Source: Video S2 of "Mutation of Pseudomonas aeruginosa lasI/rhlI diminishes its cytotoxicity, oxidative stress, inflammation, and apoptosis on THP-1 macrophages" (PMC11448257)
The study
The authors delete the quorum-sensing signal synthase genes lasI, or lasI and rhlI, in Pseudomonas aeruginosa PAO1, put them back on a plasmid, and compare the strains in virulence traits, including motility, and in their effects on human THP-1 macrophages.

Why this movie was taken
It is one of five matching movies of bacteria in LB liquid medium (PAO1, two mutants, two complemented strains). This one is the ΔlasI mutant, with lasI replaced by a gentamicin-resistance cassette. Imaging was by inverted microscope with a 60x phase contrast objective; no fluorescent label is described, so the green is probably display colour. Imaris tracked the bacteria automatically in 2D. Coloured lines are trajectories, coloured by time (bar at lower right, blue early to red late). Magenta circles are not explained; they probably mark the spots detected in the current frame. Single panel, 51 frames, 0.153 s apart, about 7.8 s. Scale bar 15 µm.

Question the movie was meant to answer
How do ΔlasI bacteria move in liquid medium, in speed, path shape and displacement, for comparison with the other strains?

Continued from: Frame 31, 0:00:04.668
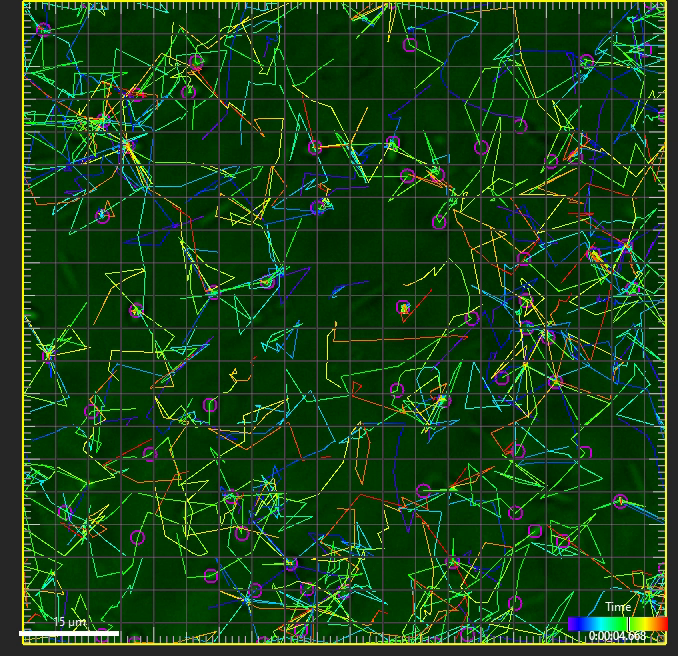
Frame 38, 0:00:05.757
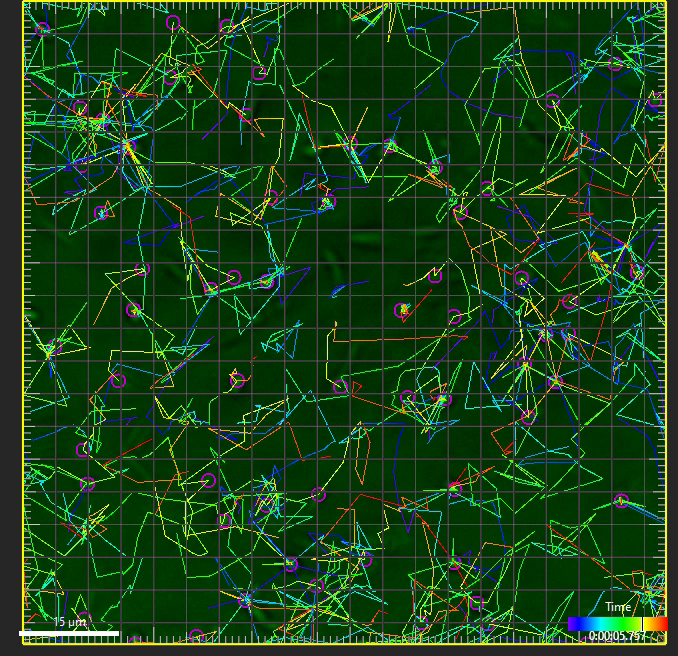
The ΔlasI population spans a wide range of swimming speeds, and two cells hold theirs for over a second. Left of centre, a slow cell with a clear body advances almost straight for about 5.7 µm in 1.09 s (5 µm/s). Diffusion should move it only 1 to 2 µm, so its flagellum is probably turning slowly or working against drag near the glass. Low on the right, another visible cell follows a gentle curve for about 14 µm in the same time, at 11 to 18 µm/s in each step. Such a steady run suggests the flagellum kept turning in one direction throughout.

Right of the centre, a track barely moves for one step and then curves away at about 18 to 21 µm/s. Its first positions have no visible body, so it is weak evidence for a motor restarting.

A blurred, unmarked body above the centre shifts about 4 and then 5.5 µm per step, probably an out-of-focus swimmer missed by the tracker. The left-of-centre pair stays put, favouring attachment or idle motors.

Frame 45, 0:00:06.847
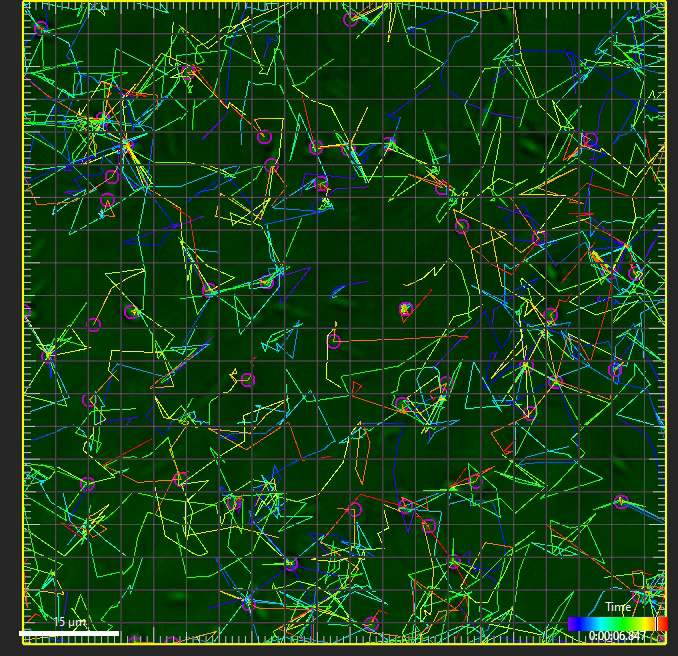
Single ΔlasI cells pass through several swimming states within a second, so loss of LasI-made signal has not locked the flagellum into one mode. In the upper right half, a visible cell advances about 3 µm, stays within about 1 µm for 0.3 s, then returns past its starting point at roughly 6 to 13 µm/s. A run, a pause and a motor reversal would explain this; other swimmers cross it during the pause, so an exchange of cells cannot be excluded.

Below the centre, another covers about 14 µm in 0.47 s, its steps falling from 44 to about 21 and 25 µm/s. In the lower left, a cell moves about 3.3 µm (21 µm/s) and then holds still for 0.3 s, probably because it touched the glass or its motor paused.

Left of the central fixed spot, a swimmer speeds up from about 15 to 41 µm/s, but the marks that follow have no body, so its apparent pause and return are not established. The marks creeping toward the central spot, and the spot above the centre that holds its place, also lack visible bodies and are probably false detections.

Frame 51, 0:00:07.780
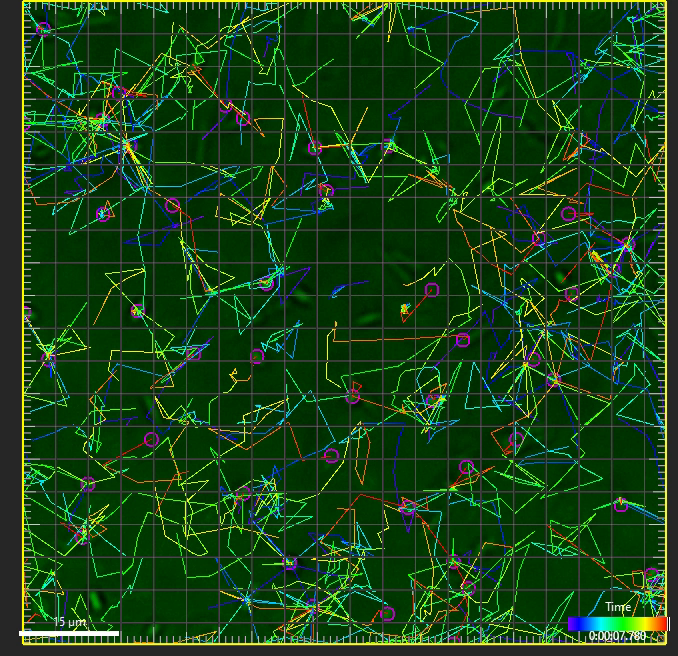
The ΔlasI cells continue to mix swimming and resting, and the longest-resting cells have not left. The left member of the left-of-centre pair loses its marker as its track leads away about 15 µm in 0.62 s, yet its body stays at its site to the last frame. The tracker has passed its identity to a swimmer, so its stillness still favours attachment. The central knotted spot also seems to depart, but it is probably dirt in the optics, and its mark is drawn toward swimmers passing over it.

In the upper right half, the cell that had turned back keeps going on a steady course, about 10 µm in 0.78 s (13 µm/s). Below the central spot, a track runs almost straight for about 20 µm (averaging 32 µm/s) and then barely moves, although one frame lacks a mark. Another runs about 8 µm, then stays within 2 µm for 0.47 s, perhaps held near the glass, but other swimmers cross that place.

Overall, ΔlasI cells can still swim fast, turn and pause. Whether they do so less well than PAO1 needs the matching movies, with false marks and tracking swaps checked in each.

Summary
Each *P. aeruginosa* cell swims by rotating a polar flagellum. LasI makes a quorum-sensing signal that acts through slow changes in gene expression, so these seconds show motility already set during growth. Throughout, ΔlasI cells form a mixture of swimmers and resting cells. Swimmers whose bodies can be seen range from about 5 µm/s (by 5.757 s) to steps near 44 µm/s (by 6.847 s). Some slow and speed up again on one heading (0.778 and 1.089 s), pause and restart (2.178 and 4.201 s), or turn back almost fully (3.734, 4.668 and 6.847 s).

At least five resting cells with visible bodies keep their sites almost throughout, several at hubs of star-shaped tracks. Free cells with idle motors should diffuse several micrometres in 7.8 s, so these cells are probably attached. The pair's left member is still present at the end, although its track wanders off. The knotted spot near the centre is probably not a cell, because the same spot appears in the movies of all five strains.

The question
The movie answers this partly. ΔlasI cells swim actively, commonly at about 15–40 µm/s, along straight or gently curved runs broken by slowing, pauses and near-reversals (0.311, 1.089, 3.268–4.668 and 6.847 s). Clear net displacements reach about 14 µm within half a second (6.847 s) or within 1.1 s (5.757 s), while resting cells mostly move 1 µm or less. These are selected tracks, not population averages. About four in ten marks away from the resting sites lie where no cell body can be made out, including the fastest long track (4.668 s). Many real swimmers, blurred into streaks of 5–7 µm, carry no mark. Together with identity swaps and movement out of focus, this makes the tracked speed, turning and displacement unreliable. A similar share of marks lacks a body in the other strains' movies, so comparing tracked averages would not remove the problem. The movie cannot show whether losing LasI reduces motility; that needs checked tracks from PAO1, the complemented strain and replicates.

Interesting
1. Three visible cells turn back by roughly 140–175° (3.734, 4.668 and 6.847 s), two of them after a slow phase or pause. In other work reversals turn the path by about 166° while pauses barely change it (PMC4817248), so motor reversal is the likeliest cause, with moderate confidence. High-speed imaging of dye-labelled flagella in all five strains would confirm it and show whether LasI matters.

2. One cell left of centre leaves its site, moves about 3 µm and then stays at the new place for most of the remaining five seconds (2.801 and 2.956 s). This could be a cell catching on the glass, although an exchange with a passing swimmer is possible. Surface-focused imaging, gentle flow, and pilus or flagellar mutants would test how such cells are held.

3. Speed drifts over several steps with little change of heading (0.778 and 1.089 s), while one cell fades from 24 µm/s to rest and restarts within about a second (1.711 and 2.178 s). Its body stays in view, so leaving focus is unlikely; surface drag, tilt or changing motor output remain, with low confidence in any one. Fast 3D tracking, with and without stator mutations, would separate these.

